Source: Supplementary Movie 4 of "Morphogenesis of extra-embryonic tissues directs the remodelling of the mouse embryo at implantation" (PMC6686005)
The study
The authors film mouse embryos cultured outside the mother around implantation and use fluorescent reporters and inhibitors to study how the blastocyst changes shape. The trophectoderm is the blastocyst's outer tissue: its polar part covers the epiblast and its mural part surrounds the cavity.

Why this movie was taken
It follows trophectoderm cells and their borders in one live E4.5 implanting blastocyst, with no inhibitor treatment mentioned. The embryo carries two GFP reporters shown in one colour (yellow): Cdx2-GFP, a nuclear reporter of trophectoderm potency, and E-cadherin-GFP, which marks cell-cell junctions. There is a single panel. Implanting embryos were imaged on a Leica SP8 with a 25x water objective and 1 µm z-steps. There are 40 time points, 5 min apart, about 3 h 15 min in total; no clock is printed. The scale bar is unlabelled here; it is 20 µm in the paper's figure of stills. No label in the frames marks which end is polar or mural.

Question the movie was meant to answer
How do the arrangement of trophectoderm cells and the shape of their borders behave over time at this stage, within and between the polar and mural regions?

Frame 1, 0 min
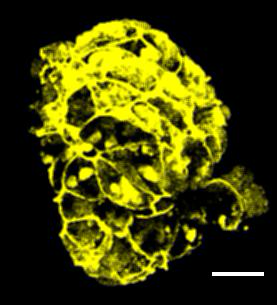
The implanting blastocyst is wrapped in trophectoderm, an epithelium whose cells are held together by E-cadherin junctions. Its polar part sits on the epiblast and at this stage comes to rely on epiblast signals, notably FGF4, to keep its stem-like, Cdx2-high state. Mural cells lose Cdx2 from about E4.0 and begin to become giant cells, a loss that in other work needs uterine factors and falling YAP-TEAD activity (PMC8967280). Also from other work, a tissue boundary forms between the two regions, and polar cells behind it become crowded, contractile and taller (PMC7816124). The movie asks whether cells hold their neighbours and border shapes or exchange and deform them, and whether such a boundary appears.

At the start the sheet is continuous but uneven. One end and the adjoining flank carry dense, saturated reporter, with arched, elongated cell outlines. Toward the other end, E-cadherin outlines larger, dimmer cells, some polygonal and some stretched, with junctions that range from straight to strongly bowed. Curved borders suggest unequal tension or pressure between neighbours, though surface curvature could contribute. The bright end is probably polar, but because both reporters share one signal, high Cdx2 cannot be separated from abundant E-cadherin. Compact bright bodies inside several cells may be Cdx2-positive nuclei or internal E-cadherin vesicles. A rounded, weakly labelled protrusion with an E-cadherin-lined edge, roughly 20 µm across, bulges from one flank, possibly a spreading trophoblast process or a loosened cell.

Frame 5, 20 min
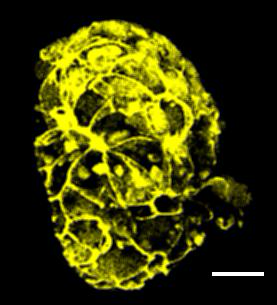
Trophectoderm cells in the middle of the embryo pull their borders together into a shared vertex. A tiny E-cadherin-outlined space there narrows to a dot by 10 min and is gone by 15 min, leaving a dense node from which several junctions radiate like a rosette. The space was either a small cell's shrinking surface or a gap between cells. Actomyosin contraction probably drives the closure, as in rosettes of other epithelia, though myosin is not labelled and a slight turn of the embryo could hide a small profile. A second dense node gathers on the far side of these cells by 15 min.

The border spanning the cells between the nodes becomes more arched, suggesting a changing balance of tension and pressure. The larger cells around the first node mostly keep their neighbours, so junctions remodel locally within a continuous sheet. Near the flank protrusion, a small dark profile opens into a rounded outline, while the protrusion itself draws in gradually. Blebs in other cells retract in about a minute (PMC4632591), so this slow withdrawal fits a contracting cell process or a loosened cell better than an ordinary bleb.

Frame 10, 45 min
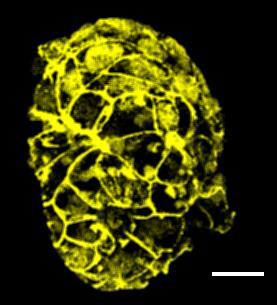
The trophectoderm keeps its two junctional nodes while the cells around them redraw their borders. Both nodes last the whole interval at nearly the same spacing, about 28 µm, so they are stable anchors rather than brief intermediates. Above the first node, one cell's domed border at 30 min becomes angular by 35 min, and its far side straightens by 40 min. That fits rising junctional tension, probably from actomyosin, though changing depth could contribute.

The border running from the second node tilts from upright to oblique between 30 and 45 min, meeting its neighbours at a clear vertex. The dark profile near the flank broadens into a polygon, while a small outlined profile near the dimmer end narrows out of view, either a shrinking apical surface or a change in depth. A slit also opens within a border above the first node, either a thin cell surface or a local separation.

The flank protrusion retracts further and its outer haze is nearly gone, continuing the slow withdrawal. Clear neighbour exchange is not established.

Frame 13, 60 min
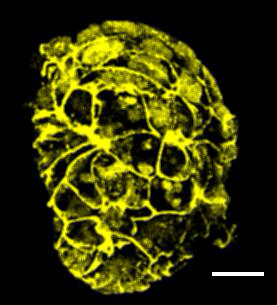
The trophectoderm cell beneath the second node rounds out its surface while keeping its neighbours. Its oblique border bows outward at 50 min, and by 60 min E-cadherin outlines a teardrop hanging from the node, straight on one side and curved on the other. The short contact at its lower corner does not visibly exchange. Uneven junctional tension against cell pressure could give this shape, though a small change in viewing depth could help complete the outline.

Above the first node, the slit within the border closes by 50 min as that border swings upright, but a small loop reopens beside it by 60 min, so this is a fluctuating pocket or thin cell profile rather than a tear that seals. Toward the dimmer end, an isolated border segment becomes a continuous arc joined to a new dense node by 60 min, so junctions also gather there, probably through contraction. The small outlined profile nearby reopens by 55 min, so its earlier closure was brief.

At the brighter end, rounded bodies begin to stand out by 55–60 min as the diffuse signal around them falls; these are probably Cdx2-positive nuclei.

The flank protrusion's outline breaks up rather than simply shrinking, so collapse, detachment or leaving the imaged depth now rivals active retraction. Both older nodes persist.

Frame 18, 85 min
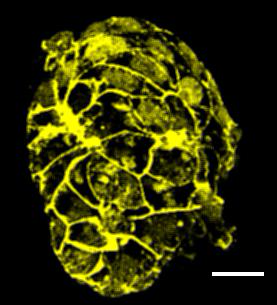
The trophectoderm redistributes junctions within its first node while the sheet stays continuous. The node's E-cadherin-rich material shifts toward the flank, and by 85 min a thick mass there is joined only narrowly to a smaller knot at the original vertex. The small cell above is squeezed into a shorter surface, and its border swings from upright to oblique, meeting the node nearer the flank. Uneven actomyosin pulling probably drives this, although bunched or folded membrane could add to the signal.

The loop beside that border widens into a closed oval by 80 min; a small apical profile or an intercellular pocket both fit.

Beneath the second node, the teardrop cell broadens and its straight side becomes kinked and oblique, yet its short corner contact still does not exchange. Toward the dimmer end, the newer node compacts as adjoining borders thicken. Cells are thus changing shape more than neighbours.

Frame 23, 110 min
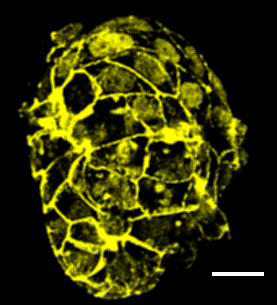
The trophectoderm continues to redistribute cell surface around its first node, where one cell expands as a tiny neighbouring profile closes. That profile, the oval noted earlier, narrows to a triangle by 100 min and disappears by 110 min, leaving a thick E-cadherin-rich border against the enlarged, rounder cell. Contraction probably gathered its junctions together, but whether it was a shrinking cell surface or a pocket remains open. The node's flank mass also loosens into a mesh of short junctions, so it is less fixed than its persistence suggested.

Borders respond differently. Those above and between the nodes flatten, and the second node's descending border straightens, making the former teardrop cell box-like. Meanwhile, the diagonal border below becomes faint and wavy, suggesting locally low tension, unless it has left the best-imaged depth. The short corner contact still persists.

The brighter end has by now fallen to about half its starting signal, level with the dimmer end, which lost only about a tenth. Most of that loss is glow between borders, so the probable nuclei, roughly one per cell, are clearest now and strengthen the case for Cdx2-positive polar cells there. The fading cannot be read as Cdx2 loss, since saturation, bleaching or depth could cause it.

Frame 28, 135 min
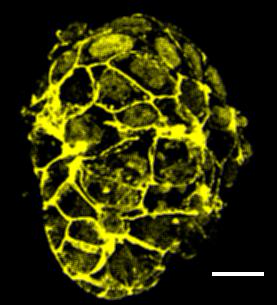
The trophectoderm cell above the second node flattens while the border between the two nodes loses its connection. Its oblique side bows outward by 120 min, and by 135 min the cell is a wide lens with its probable nucleus an oval filling it. The straight border above it holds until 125 min, then kinks downward at the cell's corner. With this kink, the contact between the nucleated cell above and the dark cell below shortens from about 12 µm at 125 min to 8 µm at 135 min, as if a junction between cells with strong and weak nuclear reporter were being pulled in, probably by actomyosin.

The spanning border ends short of the second node from 130 min and looks double and beaded by 135 min. E-cadherin may be thinning there, or the contact may have tilted out of depth. The faint diagonal below sharpens around 120–125 min and then fades again, so depth now explains it better than low tension. A broad mottled body, about 15 µm wide, also brightens beside the first node, either a large nucleus or membrane seen face-on.

Beyond the second node, one cell's compact nuclear signal falls about fourfold between 115 and 135 min and gives way to a dim haze filling the cell as its outline sharpens. Nuclear envelope breakdown would release Cdx2 this way, but a depth shift is equally possible, and the cell does not round up.

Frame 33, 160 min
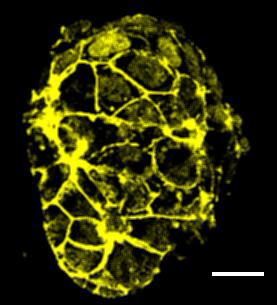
The trophectoderm draws the borders above the first node into one nearly straight line, a candidate boundary between polar and mural cells. At 135 min the line still steps about 6 µm out of straight; by 160 min it deviates by about 2 µm over some 42 µm, running from the flank along the bases of the rounded cell, a nucleated neighbour and the lens-shaped cell to the second node. The nucleated cell's contact with the dark cell across the line shrinks to about 5 µm, while the rounded cell's arched side becomes upright by 155 min and the lens becomes triangular. Shared actomyosin tension probably straightens the line, as at boundaries in zebrafish hindbrain (PMC6739871), though myosin is not labelled.

Cells with nuclear reporter line its brighter side, and the surface facing them is mostly dark. The match is imperfect: the rounded cell on the brighter side looks empty, and the broad body across the line rivals those nuclei.

The first node's two E-cadherin-rich knots fuse by 145 min into a compact star. The second node opens around a small dark space by 150 min, either a cell profile or a gap. The box-like cell beneath it rounds up, from relaxed corner tension, higher pressure or mitotic rounding. The spanning border looks single again at 140–150 min but still stops short of the second node.

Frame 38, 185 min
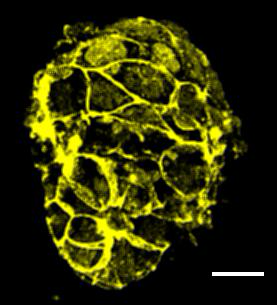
A trophectoderm cell beneath the first node rapidly expands its visible surface. A narrow wedge at 160 min opens into an almond by 165 min, then a broad oval about 14 µm wide by 185 min, bounded by a thick, arched E-cadherin border. Cell pressure or relaxation of the surrounding junctions could drive this, though its dome may also be rising into the imaged depth. The border on its flank side splays into a meshed strip, fitting a tilted contact, and the star-shaped node loosens from 175 min.

The candidate polar–mural line above persists and lengthens as the second node unravels. The node's thick bar gives way to a long, clean arc that continues the line toward the far flank, so by 180–185 min it crosses most of the visible face, about 55 µm. The node's dark space widens into a wedge beneath a small rounded profile carrying reporter as strong as the neighbouring nuclei, so Cdx2-positive cells probably lie behind this stretch too. The line's flank end frays meanwhile, so it is not equally sharp throughout.

The box-like cell, on the other side, stays round without dividing, weakening mitotic rounding. The spanning border, branched at 175 min, now appears to reach that cell's side. This could be a new contact, but depth changes prevent calling it neighbour exchange.

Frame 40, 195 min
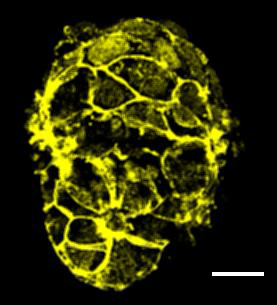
The trophectoderm's candidate polar–mural line loses some straightness in its middle as the movie ends, but remains a continuous border toward the second node. The triangular, nucleated cell resting on it, next to the flank cell, holds its straight, upright side until 190 min, then rounds by 195 min: its base bows outward across the line and that side bends, its upper part fading. Lower junctional tension or higher cell pressure could do this, but many structures change in the same 5 min, so tissue tilt may contribute. The adjoining flank cell's bulging shoulder also smooths into a slope, which fits either explanation.

The oval cell's arched border frays into a mesh and the round cell's outline turns patchy, favouring changing depth over real junction loss. The spanning border breaks midway, leaving a stub on the round cell, so the new contact I suggested remains unproven.

Cells at the dimmer end barely change, keeping their dense node and neighbours. Over the movie, border shapes thus change readily, with no division or neighbour exchange clearly resolved. No nucleated cell is seen to cross the line since it formed, which fits a boundary between polar and mural regions, but half an hour or so in one embryo is too short to show that transfer has stopped.

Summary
The trophectoderm is a continuous epithelium whose cells transmit tension through E-cadherin junctions, so pulling on one border can reshape several neighbours. At 0 min the sheet already had mixed straight and bowed borders, with denser reporter at one end. By 20 min borders in the middle had gathered into two E-cadherin-rich nodes, one after a tiny space closed. A third node formed toward the dimmer end by 60 min and remained to 195 min. From 80 to 110 min an oval profile near the first node opened, shrank and disappeared as the adjoining cell rounded. Between 130 and 160 min the stepped borders above the first node aligned into one line, its deviation from straight falling from about 8 to 2 µm. After 160 min the line extended across most of the visible face as the second node unravelled, then bent in its middle by 195 min. Probable Cdx2-positive nuclei emerged at the brighter end from about 55 min, as that end's total signal halved by 110 min. Actomyosin pulling against cell pressure is the likely driver, but myosin is unlabelled and some changes probably reflect depth.

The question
The movie supports a boundary forming between polar and mural trophectoderm, without proving it. The aligned line has nucleated, mostly straight-sided cells on its brighter, probably polar side and mostly dark, more curved cells across it. Its sharpening includes shortening of one contact across the line, from about 12 to 5 µm between 125 and 155 min. The match with Cdx2 is imperfect: one rounded cell on the polar side looks empty, and a broad signal beside the first node lies across the line. Other work describes a polar–mural boundary at implantation that precedes polar thickening (PMC7816124). Within regions, border shape is dynamic over 5–30 min, strongest near the line, whereas cells at the dimmer end keep similar shapes and neighbours from 110 to 195 min. No division, neighbour exchange or crossing of the line is clearly resolved, and there is no clear drift of cells from the bright to the dim end. One embryo cannot show how typical this is.

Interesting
The first two nodes move apart, from roughly 28 µm at 45 min to 34 µm at 110 min and about 45 µm, near opposite flanks, at 160 min. The embryo lengthens only about 5% meanwhile, so overall growth does not explain it. The cells between them may be stretching, or the surface may be turning into view. Confidence is moderate for the separation and low for its cause. Tracking vertices in the full z-stack, then cutting junctions along and across the line by laser, would test whether the line carries extra tension.

A small, dim cell profile sits against the dimmer-end node at 110, 160 and 195 min, surrounded by thick borders. It could be a cell with a constricted apex, perhaps leaving the sheet, or simply a narrow cell. Confidence is low. A sparse membrane label and a myosin reporter would show its depth and contraction.

The flank protrusion, large at 0 min, shrinks by 45 min and is no longer recognisable at 160 min. Blebs elsewhere retract in about a minute (PMC4632591), so a withdrawn trophoblast process or a dying cell is likelier. Confidence in its loss is moderate, and in its identity low. Actin, nuclear and caspase reporters would separate these.

